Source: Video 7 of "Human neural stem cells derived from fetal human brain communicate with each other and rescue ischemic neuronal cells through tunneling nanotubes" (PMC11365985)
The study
The authors use non-immortalized neural stem cell lines (hNSCs) from human fetal brain. They ask whether these cells communicate through tunneling nanotubes (thin, F-actin-containing membrane bridges between distant cells), and whether this matters for protecting neuron-like cells after oxygen and glucose deprivation.

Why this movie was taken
The paper cites Videos 5-7 together for hNSCs in 2D culture, seeded as single cells at low density on Cultrex-coated glass, with no injury. The single panel appears to overlay phase contrast (grey) with a mitochondrial dye (red). The figure legend names MitoTracker Deep Red, which depends on mitochondrial membrane potential; the live-imaging methods list other MitoTracker dyes, so the exact dye is unsure. Widefield time-lapse at 37 °C. The printed clock runs from 00:00 to 29:45 without units, probably min:s, about 15 s per frame; the methods say 5-7 s. No scale is given.

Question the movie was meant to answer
How do the cells' thin processes and any connections between cells behave over time, and where are the labelled mitochondria relative to them?

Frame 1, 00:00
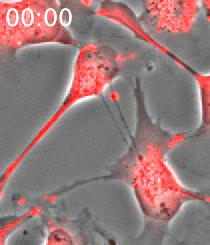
Human neural stem cells, plated sparsely on a laminin-rich matrix, spread as flat cells with a soma, broad lamellae and several processes. Thick processes normally hold microtubules, along which kinesin and dynein carry mitochondria. Thinner ones, such as filopodia, retraction fibres and tunneling nanotubes, are built mainly on actin; a nanotube spans two cells above the substrate and may join their cytoplasm. The movie probes how long such links last and whether mitochondria enter them.

At the start the cells are well spread and uninjured, and their mitochondria retain dye, which fits energised organelles if the dye is potential-dependent. In the two central cells mitochondria crowd the soma beside a paler nucleus with dark nucleoli. The upper cell also packs them along its long, tapering process, while the broad lamella that the lower cell holds out toward the upper cell is nearly empty of them.

Two thin, straight, near-parallel strands bridge the gap between these cells, and one appears to continue over the lower cell's lamella to a dark spot. Their straightness suggests tension. They carry no obvious mitochondrial signal, except that a round labelled body sits at the upper end of this strand, close to the upper cell. It could be cargo in a swelling of the strand or a detached fragment stuck to it. A single frame cannot show which cell made the strands, or whether they are open-ended.

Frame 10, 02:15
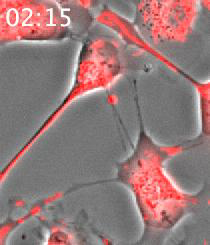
The lower cell is withdrawing the broad, mitochondria-poor lamella that reached toward the upper cell, leaving a thin, straight, slightly beaded thread whose far end stays by the upper cell's lamella. The arm narrows progressively over about two minutes, while the lower soma shifts slightly away. Probably actomyosin contraction and membrane tension pull cytoplasm back while an adhesion holds the tip. Tunneling nanotubes can form this way as touching cells separate, but a substrate-anchored retraction fibre would look the same, and continuity with the upper cell isn't shown.

No mitochondria visibly enter the new thread. The two older strands persist but no longer run parallel: their upper ends draw together at the round labelled body, while their lower ends stay apart on the lower cell. Strands that slide along a cell margin and touch can stick side by side, so this may be the start of their merging. The body itself stays beside the upper cell, with no clear transport. By contrast, labelled mitochondria in the upper cell's lamella keep changing shape and position, and near the lower left neighbour some now extend slightly farther along the process leading to the lower cell, probably along microtubules.

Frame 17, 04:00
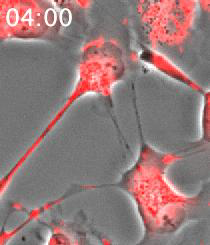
Two contacts let go in this interval: the neighbour on the right recoils its thick, mitochondria-filled process, and the lower cell loses one of its two original strands. For about the first minute the process barely shortens. Its far tip then lets go and recoils past the upper cell within about a minute, bunching into a short, thick club. That delay and sudden recoil suggest stored tension released when an adhesion failed, probably with actomyosin contraction. Mitochondria sit behind the dark tip, but sequential channel capture could exaggerate that gap.

The thinner original strand, whose upper end had already joined its partner, comes off the lower cell between 03:30 and 04:00. Its lower end hangs free beside the other strand as a short beaded tail. A single original strand and the newer thread therefore now bridge the central cells.

The round body reaches the upper cell's margin by 03:30, either drawn inward or overtaken by the cell edge.

On the process between the lower-left neighbour and the lower cell, an elongated mitochondrion advances into the thin stretch within about 45 s, then stops short of the lower soma. Such fast directed travel suggests microtubule motors, but transfer isn't shown. Mitochondria also reach the base of the newer thread without visibly entering it.

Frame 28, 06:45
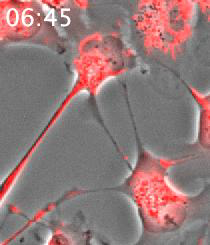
The right neighbour ends its recoil but stays tethered. Its club-shaped process shortens further until 04:30, then flattens within about 30 s onto a thin filament running along the vacated route, beside a faint membrane veil. A fine line is already there at 04:30-04:45, just behind the recoiling tip, so much of the filament is probably a retraction fibre left by the departing process; some actin-driven regrowth may add to it, because the line becomes clearer as far as the gap between the upper cell and its upper-right neighbour by 06:45. Mitochondria stay at its base, and contact isn't proven.

The freed tail of the thinner strand folds onto its partner and is gone by 04:45. Labelled bodies now make brief or partial moves on both remaining links. On the newer thread a faint speck leaves the lower cell at 04:30, advances until 04:45 and is back at the base by 05:30, so mitochondria can enter this thread but do not cross it. On the older strand, a small body leaves the lower cell's margin at 05:45, lies just outside by 06:15 and then hardly moves; it is perhaps a mitochondrial fragment. At that strand's opposite base the round body stays distinct until 06:15, then merges with the upper cell's mitochondria by 06:45. The lower-left neighbour's elongated mitochondrion backs away from the lower cell, so its earlier advance did not become transfer.

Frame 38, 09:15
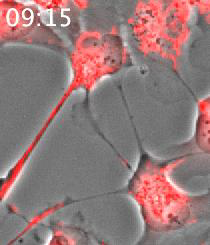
The cells hold their thin links while drawing back the thick cytoplasm that feeds them. The right neighbour's mitochondria-rich stump recoils almost into its soma by 09:15, leaving a taut filament. At the filament's other end, the upper-right neighbour extends mitochondria to the margin where it meets the filament but not visibly along it. On the lower-left process, the mitochondria pull farther back and the empty stretch toward the lower cell lengthens and straightens, so tension probably rises as organelles leave.

The labelled body on the strand lengthens into a rod along its axis yet remains just outside the lower cell. That fits a mitochondrion stretching within a narrow tube, probably stalled, and isn't evidence of transfer. A thin veil spreads beside this strand's upper base, suggesting active actin there and some contact with the substrate.

The newer thread's upper end drifts gradually in the same direction as the upper cell, past stationary debris. This weakens my purely substrate-anchored reading and favours attachment to that cell, though not open continuity.

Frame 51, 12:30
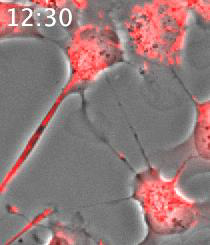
The lower cell keeps pulling itself back, drawing its links longer and thinner. The recoil first drags the labelled rod: between 09:15 and 10:00 it slips back about one rod-length toward the lower cell as the strand shifts with that cell. Part of the rod's motion is therefore movement of the strand itself. As the margin recedes, more of the strand is exposed and the rod holds position until about 11:15. By 12:15 it has moved the other way by slightly more than it was dragged, becomes more compact and lies beside a dark swelling, clearly farther from the lower cell. Motor transport could explain this step, but so could membrane flow or strand movement. It is far from delivery.

On the newer thread, beads shift toward the lower cell as the part near the upper cell becomes faint. Contents or membrane are probably being reeled in, and thinning or defocus could hide the far end, so attachment there is less certain than I suggested. The lower-left link also becomes barely visible as its mitochondria withdraw further.

The upper cell's long process carries mitochondria-poor swellings that move toward the soma, perhaps packets of cytoplasm. The lower cell's arm toward the right neighbour narrows too, but keeps its mitochondria.

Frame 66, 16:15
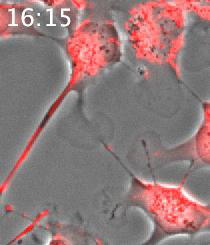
Two of the lower cell's links fail, and both become sites of renewed membrane activity. The lower-left link shortens to a stub between 13:00 and 13:45; the stub then branches and ruffles, and by 16:15 it is a faint, wrinkled veil with mitochondria moving in behind it. The newer thread loses its upper end at about 14:15, crumples at 14:30, then settles as a short, straight stalk with a bulbous tip. Slackening suggests lost tension. This thread therefore made no lasting connection to the upper cell. Instead, the right neighbour's arm spreads a round veil around the stalk from 14:30 onward, and one of its labelled bodies, after a brief retreat, moves out along the arm to within a short distance of the stalk by 16:15. Rac/Arp2/3-driven actin growth could build both veils. A broken link has thus been met by a different cell, although contact of membranes, let alone continuity, isn't shown.

The strand with the labelled rod survives. The rod creeps farther toward the upper cell, whose thin veil broadens to near its position, while mitochondria crowd the lower base. Steady displacement favours directed transport, though membrane flow remains possible; it hasn't reached the upper soma.

In the upper cell's long process a dark swelling creeps somaward and flattens, and mitochondrial signal breaks there. Mitochondria also thin out in the lower cell's arm to the right neighbour, but the upper-right neighbour pushes a wedge of them into its filament's base.

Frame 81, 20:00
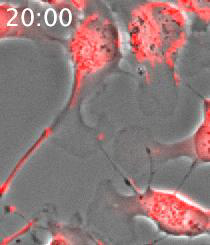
The upper cell's lamella and the surviving strand now meet around the labelled body, which shortens from a rod into a round spot as it reaches the strand's upper end between 17:00 and 18:45, then pauses. Motor transport or membrane flow could have carried it there; rounding fits release from a narrow tube. Entry into the upper cell's cytoplasm isn't proven, because the veil may simply lie beneath it. At the opposite end, the lower cell's margin recedes and leaves a dark swelling with labelled material on the strand by 18:45. It sits close to the former margin, so exposure by retraction is likelier than long outward travel.

The stalk left by the newer thread now links the lower cell to the right neighbour: its bulbed tip stays on that neighbour's widening lamella, shifts with it toward the neighbour's arm by 20:00, and one of the neighbour's labelled bodies halts beside it. The older arm to the same neighbour persists as a thread now almost empty of mitochondria. The lower cell's ruffling edge flattens into a smooth lamella, probably by branched actin growth; mitochondria enter its neck but later become sparse.

The upper cell's long process flattens and bends near the soma. The stretch where its dark swelling lay is now almost free of dye, and this widening gap separates its mitochondria into proximal and distal groups.

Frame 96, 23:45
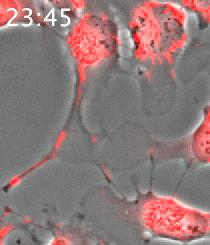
The surviving strand now carries a second labelled body away from the lower cell. Its rod, beside the dark swelling, advances steadily toward the upper cell, so retraction may have exposed it but does not explain this later travel. The label starts on the swelling's lower-cell side and ends ahead of it, which hints at motor transport past the swelling, though sideways drift of the strand and sequential channel capture could contribute. It is still outside the upper soma.

The upper cell's veil advances between its long process and the strand, passing the first body, which stays at that margin. Both supports bend where the veil's edge meets them, suggesting it pulls on them. The long process's dark distal tip comes into view as its mitochondria shift somaward, so it is probably retracting.

The right neighbour's lamella spreads toward the same margin. The lower cell gains a short, knobbed projection, probably a filopodium, while its two threads to that neighbour persist without clear mitochondrial entry.

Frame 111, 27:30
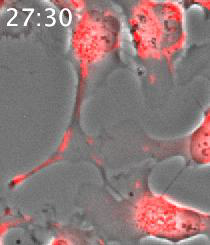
The lower cell and the right neighbour turn a thread contact into a broad bridge. Between 24:30 and 25:30 the lower cell's short projection gives way to a ruffling veil that fills the space up to the nearer thread. By 27:00 this sheet meets the neighbour's lamella and has taken in that thread, and its free side forms a smooth concave arc, as expected of a membrane edge under tension. Branched actin growth, using the projection and thread as scaffolds, is a likely mechanism. A labelled body appears at the sheet's base only at 27:30; fusion of the two cells isn't shown. The farther thread stays taut and unlabelled.

The second body reaches the upper cell's veil margin on the surviving strand, but entry remains unproven. The right neighbour's lamella now abuts the same margin, so even which cell's cytoplasm lies around the strand there is unclear. The dark swelling stretches and shifts the same way behind the body, so membrane flow or strand movement is as plausible as the motor transport I favoured. The upper cell's distal tip draws back, supporting retraction, while a labelled body advances into the upper-right neighbour's lamella.

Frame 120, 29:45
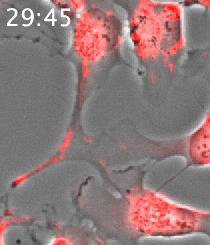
The lower cell keeps moving forward: its soma, nucleus included, shifts toward the side where its broad lamella has spread. By 29:00 that lamella's edge folds up into a dark, crinkled ruffle, and by 29:45 a second ruffle marks the sheet joining the right neighbour. Branched actin growth outpacing adhesion probably lifts these edges, while traction draws the soma in.

The labelled body in the sheet rejoins the soma's mitochondria by 28:30: its entry was brief, and the advancing soma partly overtook it. In the right neighbour's lamella, another body steps toward the upper cell, pauses for over a minute, then steps again, which suggests motor transport within that cell.

On the surviving strand, the second body makes no further net progress, and the first stays in the veil region. Strand-borne cargo therefore reached the upper cell's margin, but the movie ends without demonstrated transfer. The farther thread stays taut and unlabelled as its base moves with the soma.

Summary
These neural stem cells continually make, stretch and dismantle contacts. Actin probably builds their veils and thin links, contractility draws cytoplasm back, and microtubule motors probably move mitochondria through the thicker processes.

At 00:00, two thin strands bridge the central cells. By 02:15 their upper ends converge and the lower cell's retracting lamella leaves another thread. By 04:00 the thinner strand has come off the lower cell and the right neighbour's thick process has recoiled, leaving a thin filament that is probably a retraction fibre.

The lower-left link fails at 13:00-13:45 and the newer thread leaves the upper cell at about 14:15; veils follow, and the right neighbour's lamella takes up the thread's stalk. One original strand lasts, carrying a labelled body from the lower cell's margin (05:45) to the upper cell's veil margin (17:00-18:45). A second separates from the lower cell at about 21:15-21:45 and arrives by 27:30. Meanwhile, the upper cell's long process retracts, its mitochondria separating into groups.

At 24:30-27:00 a veil from the lower cell meets the right neighbour's lamella and absorbs the stalk. Ruffles mark both the lower cell's lamella and this sheet by 29:45, as its soma moves forward.

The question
The movie answers this partly. It clearly shows that thin links are dynamic and differ in lifetime: one spans the movie, while others form by retraction (00:00-02:15), come off (03:30-04:00, 13:00-14:15), pass to another cell (14:30-20:00) or are overtaken by lamellae (24:30-27:00). Mitochondria fill somata and thick processes but are sparse in thin links. The exceptions are a speck that enters the newer thread and returns (04:30-05:30), and two bodies on the surviving strand that move from the lower cell's margin to the upper cell's veil.

Transfer isn't shown, because neither of these two bodies is seen joining the upper cell's mitochondria by 29:45. A round body at the strand's upper end did merge with them by 06:45, but it lay beside the upper cell from the start, so its origin is unknown. A tunneling nanotube should contain actin and hang clear of the substrate (PMC13237313). Widefield images can't establish either, nor open ends, so that name remains an inference.

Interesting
First, the lower-left stub becomes a ruffling veil within minutes of link failure (13:00-16:15). In neutrophils, lowering membrane tension releases actin assembly around the cell (PMC4900667), so lost tension may act similarly here through Rac and Arp2/3. The sequence is clear, the cause a guess. Laser-cutting links while imaging a Rac sensor, with and without Arp2/3 inhibition, would test it.

Second, the second labelled body travels with a dark swelling that stretches and shifts behind it (21:45-27:30). The swelling could be a membrane bulge accommodating cargo, or both could ride on flowing membrane; the first body was at one point dragged backward with its strand (09:15-10:00), so strand movement matters. I am moderately sure swelling and body are associated. Tracking membrane and matrix-mitochondrial markers together, with kinesin or dynein inhibition, would separate these.

Third, the mitochondria of the upper cell's long process part where a dark swelling creeps somaward and flattens (12:30-20:00), and the process tip later draws back. The swelling may displace mitochondria, or local microtubule loss could explain both, but depolarisation could also hide mitochondria in the gap. I am confident of the gap, not its cause. A microtubule label and a potential-independent mitochondrial reporter would distinguish them.

